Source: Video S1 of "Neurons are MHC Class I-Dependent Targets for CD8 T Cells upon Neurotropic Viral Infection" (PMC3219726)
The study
The authors isolate CD8 T cells from the brains of Lewis rats infected with Borna disease virus (BDV), a virus that infects neurons, add them without further stimulation to primary cortical neuron cultures from Lewis rat embryos, and use live imaging to study how the T cells and neurons interact.

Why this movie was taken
It shows the non-infected neuron condition, to be compared with a companion movie using BDV-infected neurons. Neurons are loaded with calcein-AM (green, labels live cells). CD8 T cells sorted from infected rat brains are labelled with the membrane dye PKH-26 (red). Lines are computer-generated tracks of individual T cells, drawn with Imaris software and colour-coded for time (the paper gives blue for early to yellow for late). Single panel, confocal, 10X objective, about one image every 20 s; the printed clock runs from 0 to about 39.5 min. Scale bar 100 µm.

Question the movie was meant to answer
How do brain-derived CD8 T cells behave when placed on non-infected neurons; do they move, how much, and what contacts do they make with the neurons?

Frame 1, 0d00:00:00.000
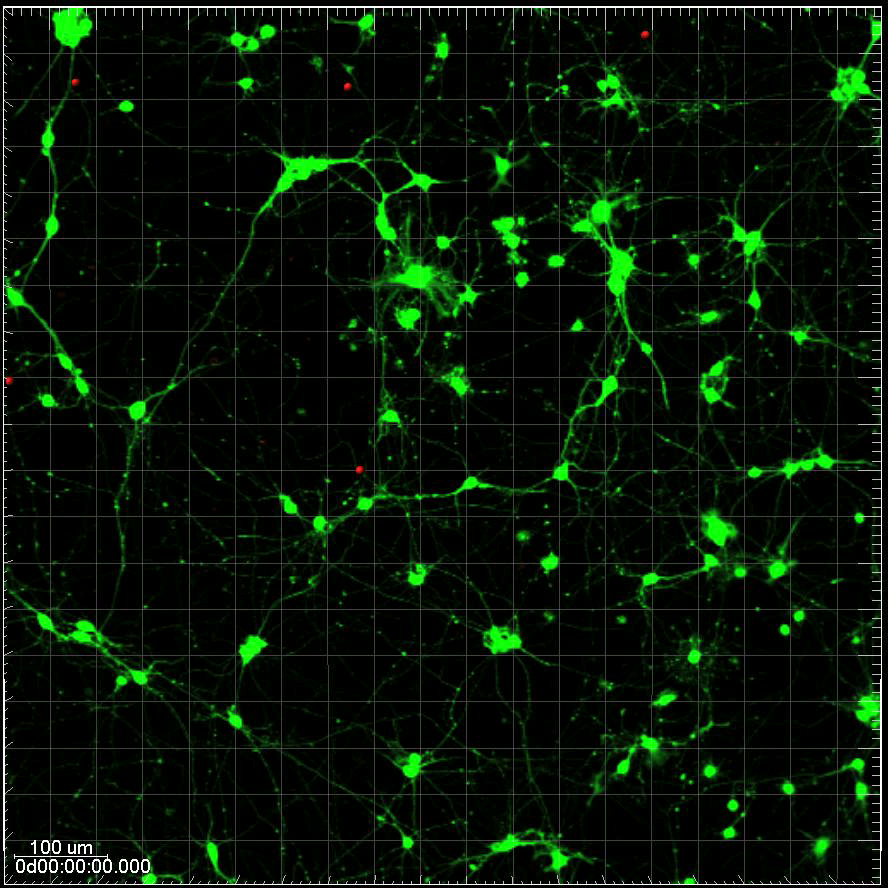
This is a living network of rat cortical neurons just as brain-derived CD8 T cells begin to be followed on it. The neurons have cleaved and retained calcein, so they have active esterases and intact membranes. Their somata, single or clustered, are linked by long neurites and bundles across a mesh of finer processes. Calcein marks any live cell, so the cells with a fringe of short radiating processes could be glia.

Five PKH-26-labelled T cells are clearly visible, each about 8 µm across. They are sparse and well separated, in gaps or beside thin neurites, with none clearly seated on a soma. At 10X, and possibly drawn as software spots, their roundness says little about polarity.

In other systems, CD8 T cells crawl by actin flow and adhesion, scanning surfaces for viral peptide on MHC class I. T-cell receptor recognition usually slows or stops them and stabilises a synapse. Resting neurons generally display little MHC class I, and these carry no BDV antigen, so this culture tests what the T cells do without their viral target, including whether they crawl, pause or stick to somata or neurites.

No tracks have accumulated, so this frame sets starting positions and neuronal integrity but cannot show motility or contact duration.

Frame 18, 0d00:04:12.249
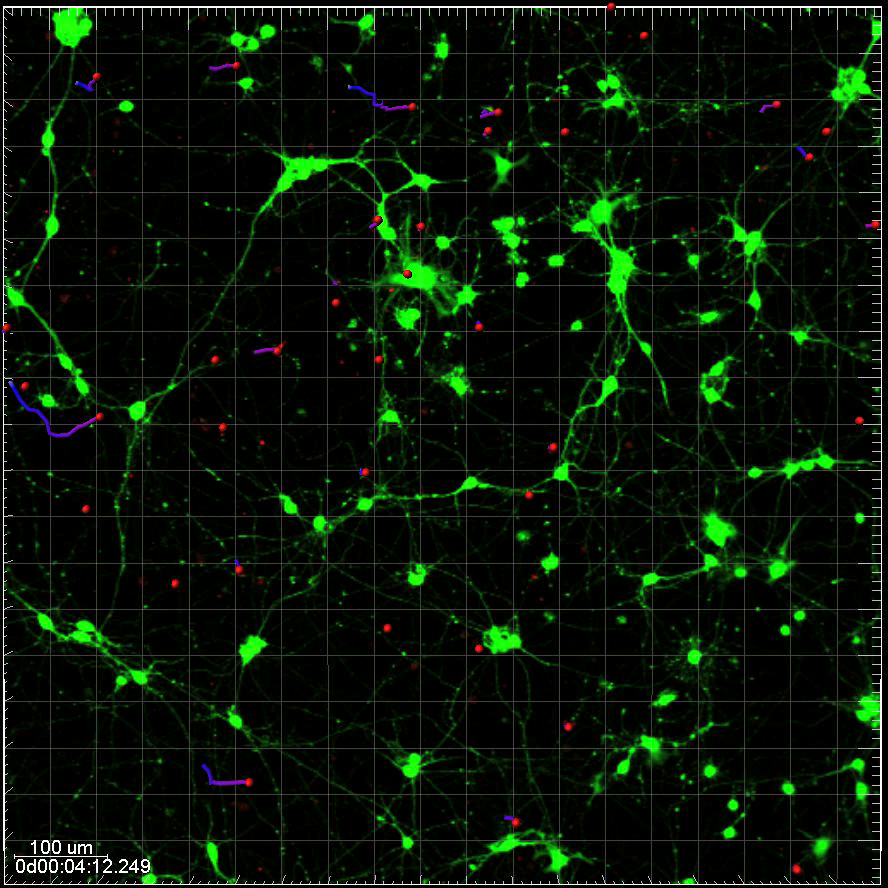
More than thirty PKH-26-labelled CD8 T cells now lie on the network. Probably they are settling from the medium into the focal plane, since many appear mid-field and four minutes is too short for division; the first five were therefore only the earliest arrivals.

Their movement is uneven. The T cell that began at the left edge of the network covers roughly 130 µm of curved path, about 30 µm/min, passing below a small soma without stopping. Another pauses for about two minutes, then moves on. Others barely shift, including one over the large fringed cell for about three minutes; overlap at 10X cannot prove contact.

Fast crawling could explain the long tracks. However, several distant T cells share a direction and speed up together in the last minute, so fluid drift of loosely attached cells may contribute. Staying put may likewise reflect adhesion rather than antigen recognition.

The neurons keep their calcein and shape, with no sign of membrane damage.

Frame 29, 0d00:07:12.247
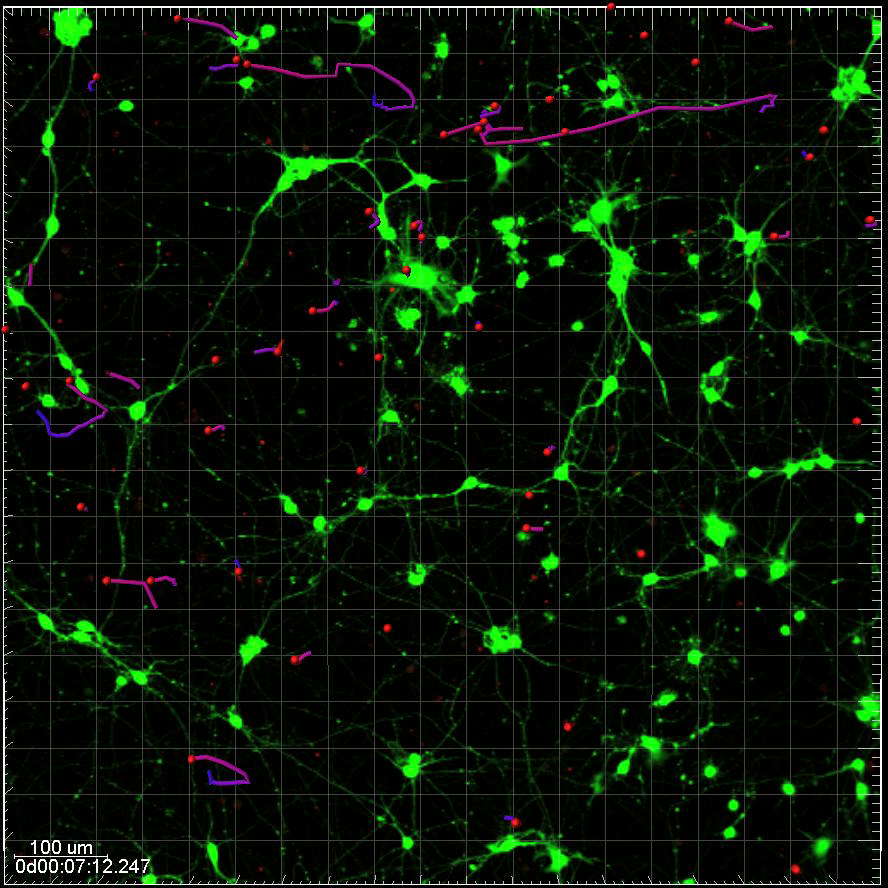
Two populations of CD8 T cells now separate: some stay anchored, while others are swept across the network. About a dozen well-separated T cells shift toward the left side of the culture, and several that had been heading the other way turn back together. One near the top, almost still until about 5 min, then covers roughly 300 µm in under two minutes, peaking near 200 µm/min. CD8 T cells crawling on mouse neuron cultures averaged only about 4–6 µm/min, in random directions (PMC9960285), so bulk fluid movement of loosely attached cells is the likelier cause, though a track-linking error is possible for the fastest. Faint out-of-focus bodies floating among the T cells drift leftward too, which strongly supports moving medium and makes the earlier 30 µm/min doubtful as crawling speed.

Other T cells resist this displacement, so they are probably adherent. One has stayed over the large fringed cell for about six minutes, and another makes only small steps beside a soma, possibly local crawling. Without viral antigen, such holding probably reflects integrin-type adhesion or trapping among processes. The neurons keep their calcein and neurites.

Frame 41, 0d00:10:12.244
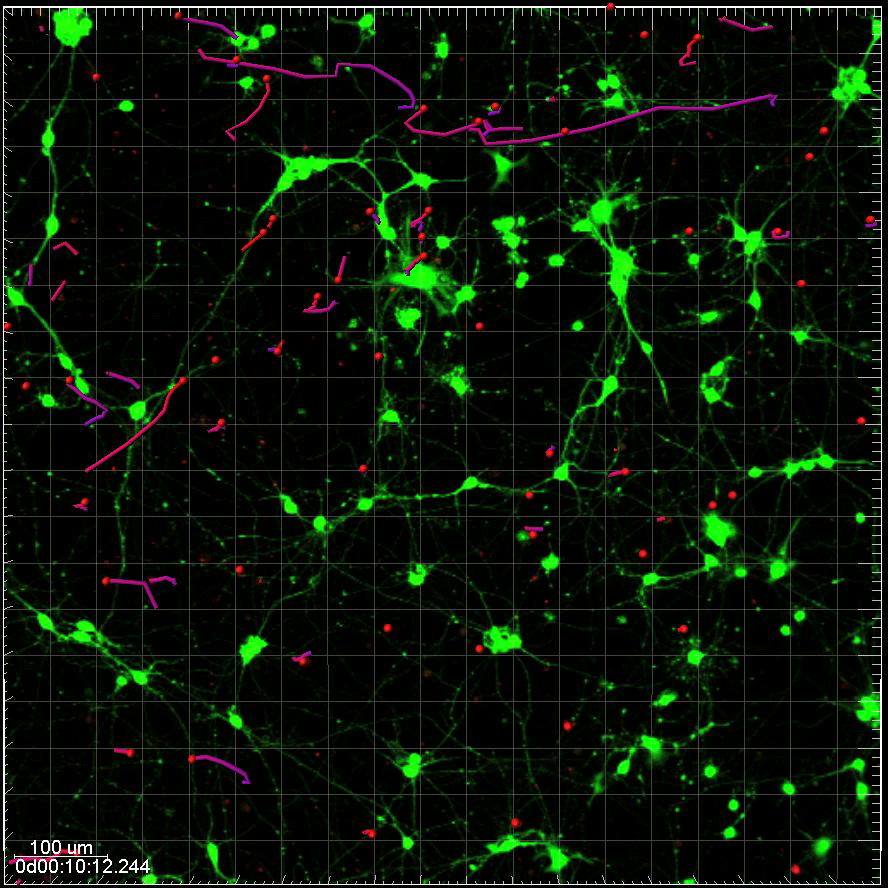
The CD8 T cells still divide into held and displaced cells, but the displacement has reversed. Several that had been moving leftward now move up and to the right. Near the small left-hand soma, a newly tracked T cell covers about 100 µm in a minute, then slows markedly where it meets a neurite. Another newly tracked one travels beside the long neurite bundle at roughly 85 µm/min. Both paths resemble neurite guidance, yet T cells away from neurites share the direction, and faint bodies floating out of focus turn the same way, so back-and-forth fluid movement remains likelier. The slowing could be transient adhesion or simply weaker flow.

The T cell held over the large fringed cell now shifts about 25 µm, mostly at a gradual 10 µm/min or so. That speed suits crawling, but its direction matches its neighbours', so slow dragging is possible. Its hold was therefore not fixed arrest.

Many others barely move, including one sitting on that same neurite throughout, probably through adhesion. The neurons keep their calcein and neurites, showing no sign of T-cell-inflicted damage.

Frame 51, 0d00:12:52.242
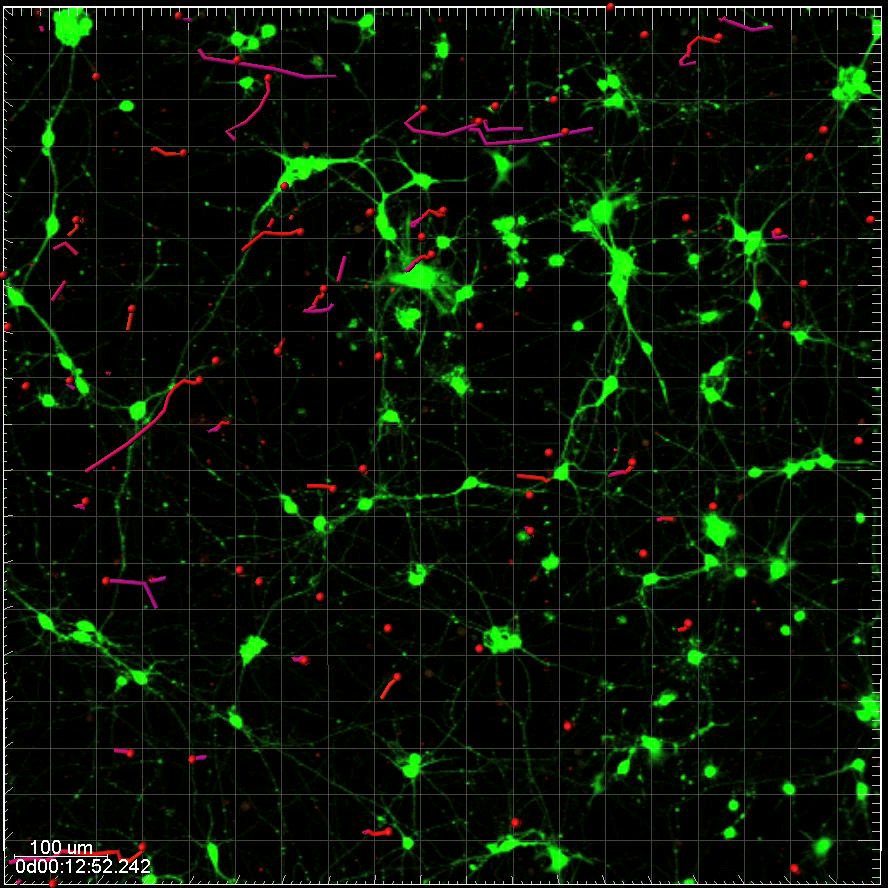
The CD8 T cells already on the network are losing momentum and coming to rest, while more keep arriving: nearly 70 are now shown, against fewer than 60 at 10 min. Neurites do not seem to steer them. The T cell that had travelled beside the long neurite bundle leaves it, moves about 40 µm rightward within about a minute, most of it in the first 40 seconds, then stays put in a gap. The one near the small left-hand soma likewise goes about 18 µm past its neurite and halts. This weakens neurite guidance. Several distant T cells share the short rightward shift, so residual fluid drift still fits, with adhesion probably taking hold. Drift has not ended: late on, a newly tracked T cell moves about 20 µm in 20 seconds.

Another T cell appears beside the soma cluster at the top of the bundle and holds for over 1.5 minutes. This is a plausible contact, but too brief and coarsely resolved to call a synapse. The T cell over the large fringed cell shifts only slightly.

The neurons keep their calcein and processes. The older tracks shorten only because the display drops old positions.

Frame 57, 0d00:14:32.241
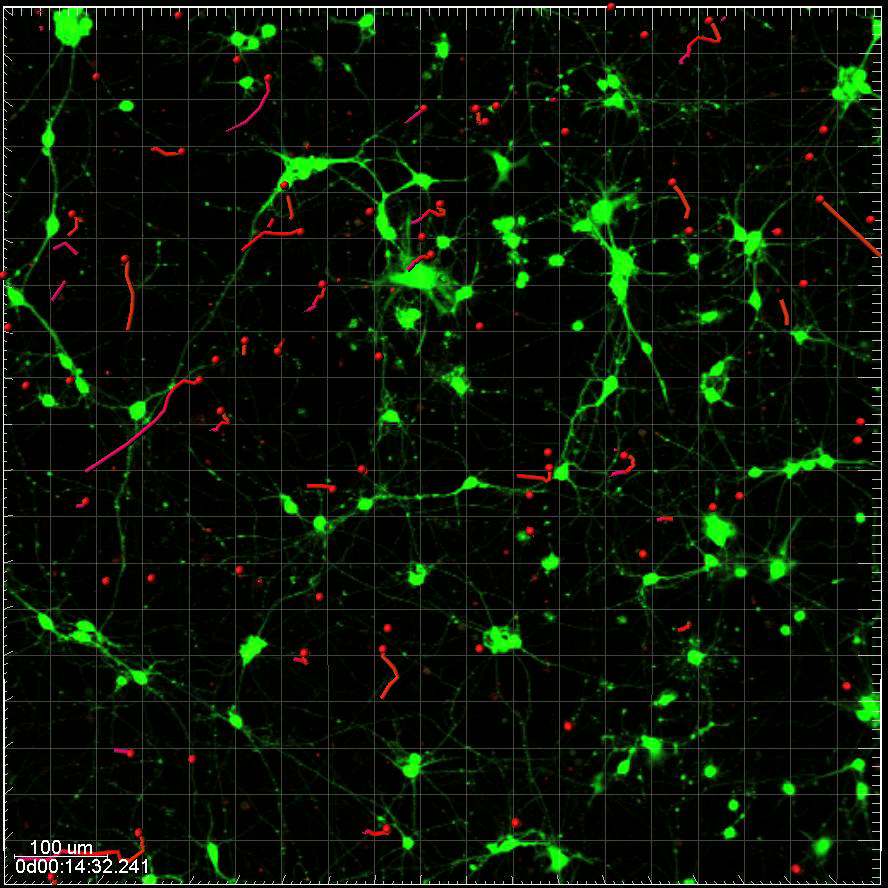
The CD8 T cells are still mostly held in place, but loosely attached ones make a shared burst of movement, so the drift had not simply died away as the last note suggested. In the first minute, T cells far apart all travel toward the top of the network: one on the left covers about 53 µm, and one in a gap between two neuron groups about 40 µm. They then stop together and stay put. Such synchronised starts and stops again point to fluid displacement followed by re-adhesion, though some crawling cannot be excluded. At the end, a newly tracked T cell at the right edge jumps about 85 µm in 20 s, too fast for crawling and possibly a linking error.

Another T cell shifts roughly 15 µm and rests against the soma at the junction of two neurite bundles for about a minute. The one by the soma cluster has now held for over three minutes. Both suggest adhesion without proving synapses, and the adjacent neurons retain calcein and their processes.

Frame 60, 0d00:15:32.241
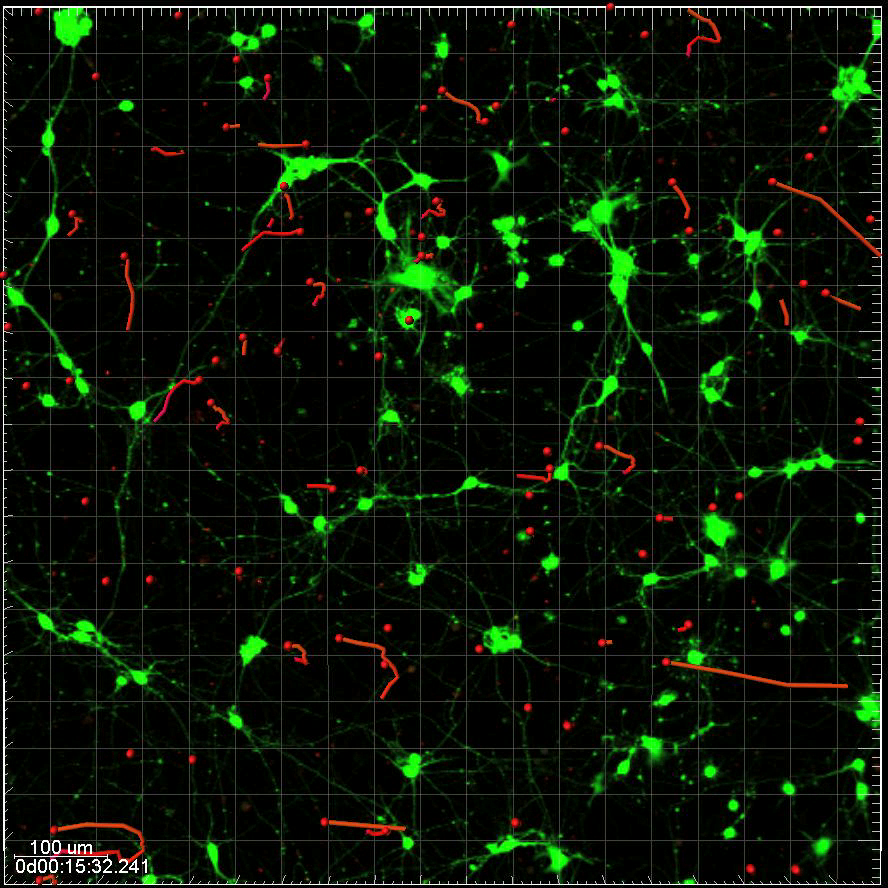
Loosely held CD8 T cells are swept again, now mostly leftward rather than toward the top of the network, while their anchored neighbours stay put. A newly tracked T cell entering at the lower right covers nearly 200 µm at a steady 60–70 µm every 20 s, much too fast for crawling, and it does not stop on reaching the processes of a star-shaped cell. Another in the lower left moves about 90 µm. The one that jumped at the right edge keeps going the same way for roughly 55 µm while slowing, so that jump now looks less like a linking error. A gap-dwelling T cell drifts about 28 µm at a crawling-like speed, but in the shared direction.

The T cells beside the soma cluster and the junction soma hold for more than four and about two minutes, respectively, so they probably adhere firmly enough to resist this displacement. Another newly overlies a rounded soma, but only at the last moment. The neurons retain calcein and their processes.

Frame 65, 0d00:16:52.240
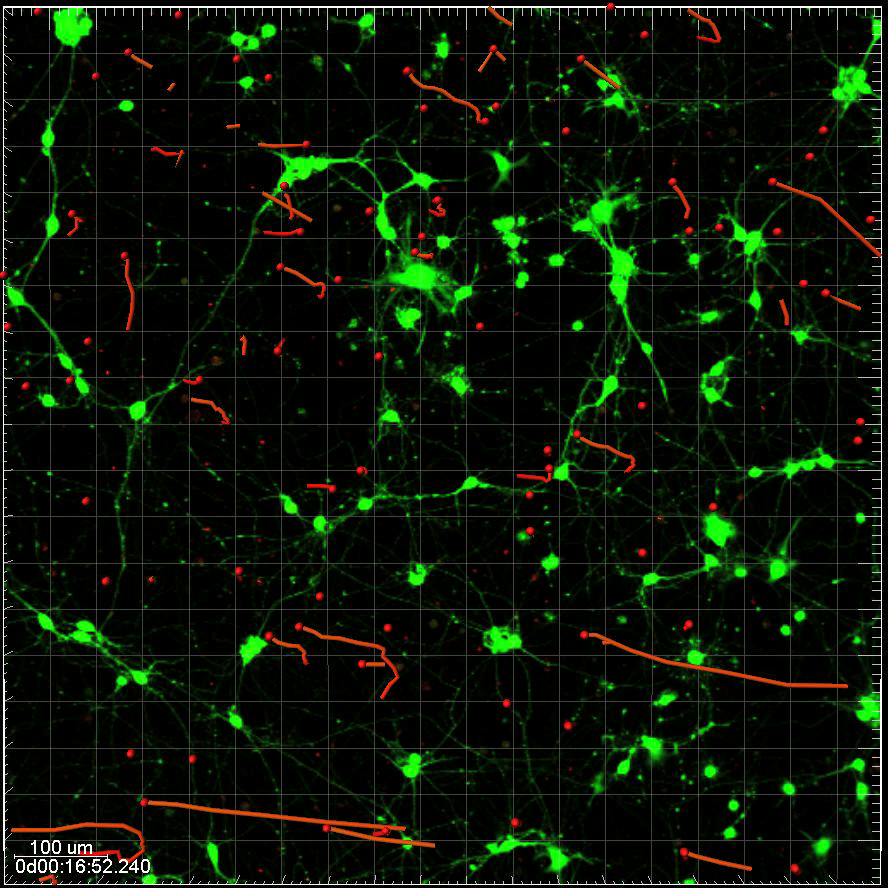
The leftward sweep of loosely held CD8 T cells is weakening, and some are re-adhering. The T cell that passed the star-shaped cell slows from about 40 to 10 µm per 20 s, and another crossing the lower left slows from roughly 65 to 35. Several others make shorter moves in nearly the same direction. This shared slowing, despite very different speeds, fits a fading fluid current acting on cells with unequal attachment better than independent searching. The right-edge T cell swept earlier now stays put.

One T cell shifts about 22 µm and ends against a soma, at a pace compatible with crawling. Another slows to a halt beside the neurite bundle above the junction soma. Both follow the common direction, so passive delivery and capture by adhesion is as plausible as active approach.

The T cell seen over the rounded soma is no longer displayed there within 20 s, so no lasting contact was established. Those beside the soma cluster and junction soma still hold, after more than five and about three minutes. The neurons retain calcein and their processes.

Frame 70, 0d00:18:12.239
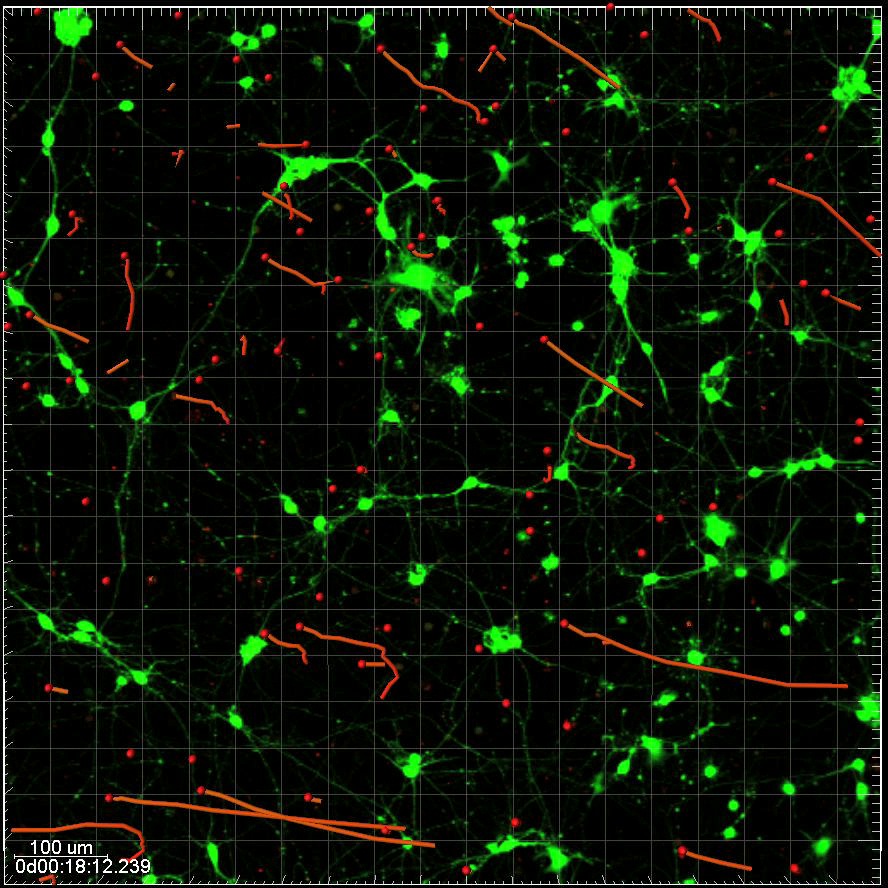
Loosely held CD8 T cells are still carried in one shared direction, now leftward and slightly toward the top of the network, and they keep slowing. One travels about 125 µm straight across a neurite bundle and a soma without stopping, while its steps shrink from roughly 50 to 20–30 µm per 20 s. Others in the lower left (about 130 µm) and near the left-hand neurite chain (about 65 µm) decelerate likewise. Because these distant T cells slow together, a fading current still explains them better than searching, and neurons in their path do not reliably capture them.

The T cell that reached a soma earlier stays there, shifting only a few microns, and the one beside the soma cluster has held for more than six minutes. Adhesion therefore probably resists the flow. The T cells at the junction soma and the nearby bundle are no longer displayed, through either detachment or lost tracking, so those contacts cannot be called lasting. The neurons keep their calcein and processes.

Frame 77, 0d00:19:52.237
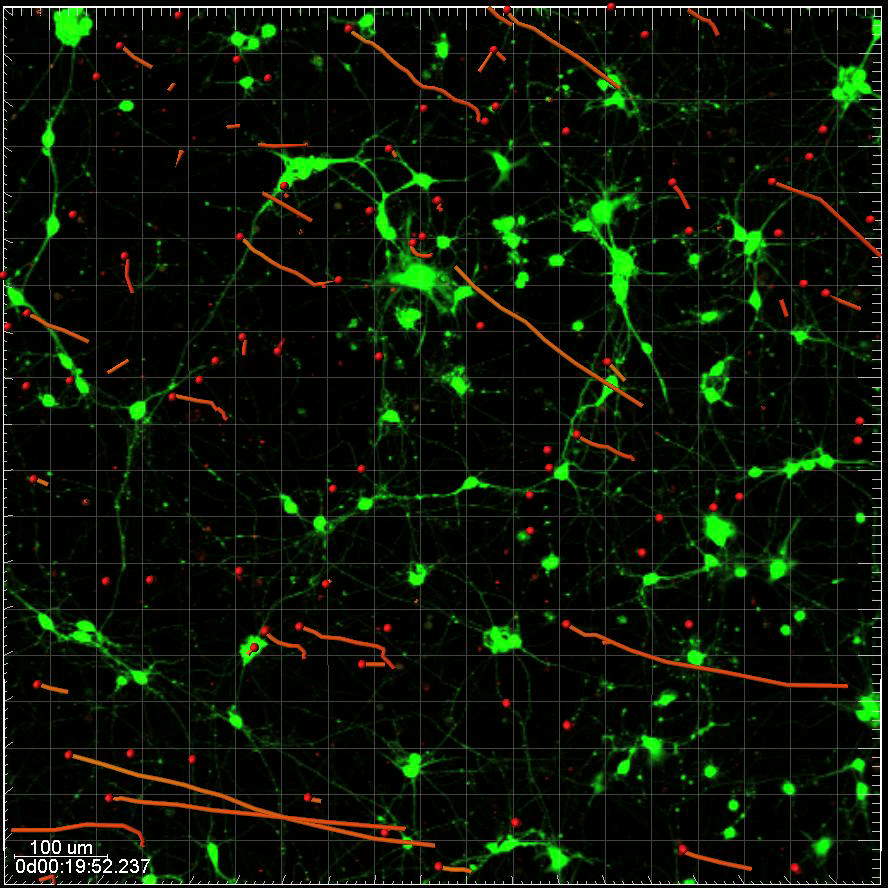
The shared current still carries a few CD8 T cells leftward and toward the top of the network, while adhesion probably keeps most of the roughly 90 now present in place. One crosses about 125 µm to the edge of the large fringed cell in 80 seconds, then is no longer displayed, so arrest cannot be claimed. Another in the lower left covers about 145 µm unevenly, without the steady slowing noted before, while a T cell that had travelled on a nearby path stays put. Neighbours in the same current can thus differ in attachment. Slower T cells shift 30–40 µm in the same direction, one ending at the long neurite bundle, probably passively delivered.

T cells reappear beside the junction soma and nearby bundle at their earlier positions, so their disappearance was probably lost tracking, not detachment. The one by the soma cluster has held for over eight minutes. A second spot appears intermittently inside the lower-left soma, with no T cell seen approaching it. That soma's own PKH-channel signal has been rising diffusely, so the spot may not be a T cell. The neurons keep their calcein and processes, so prolonged proximity brings no visible injury.

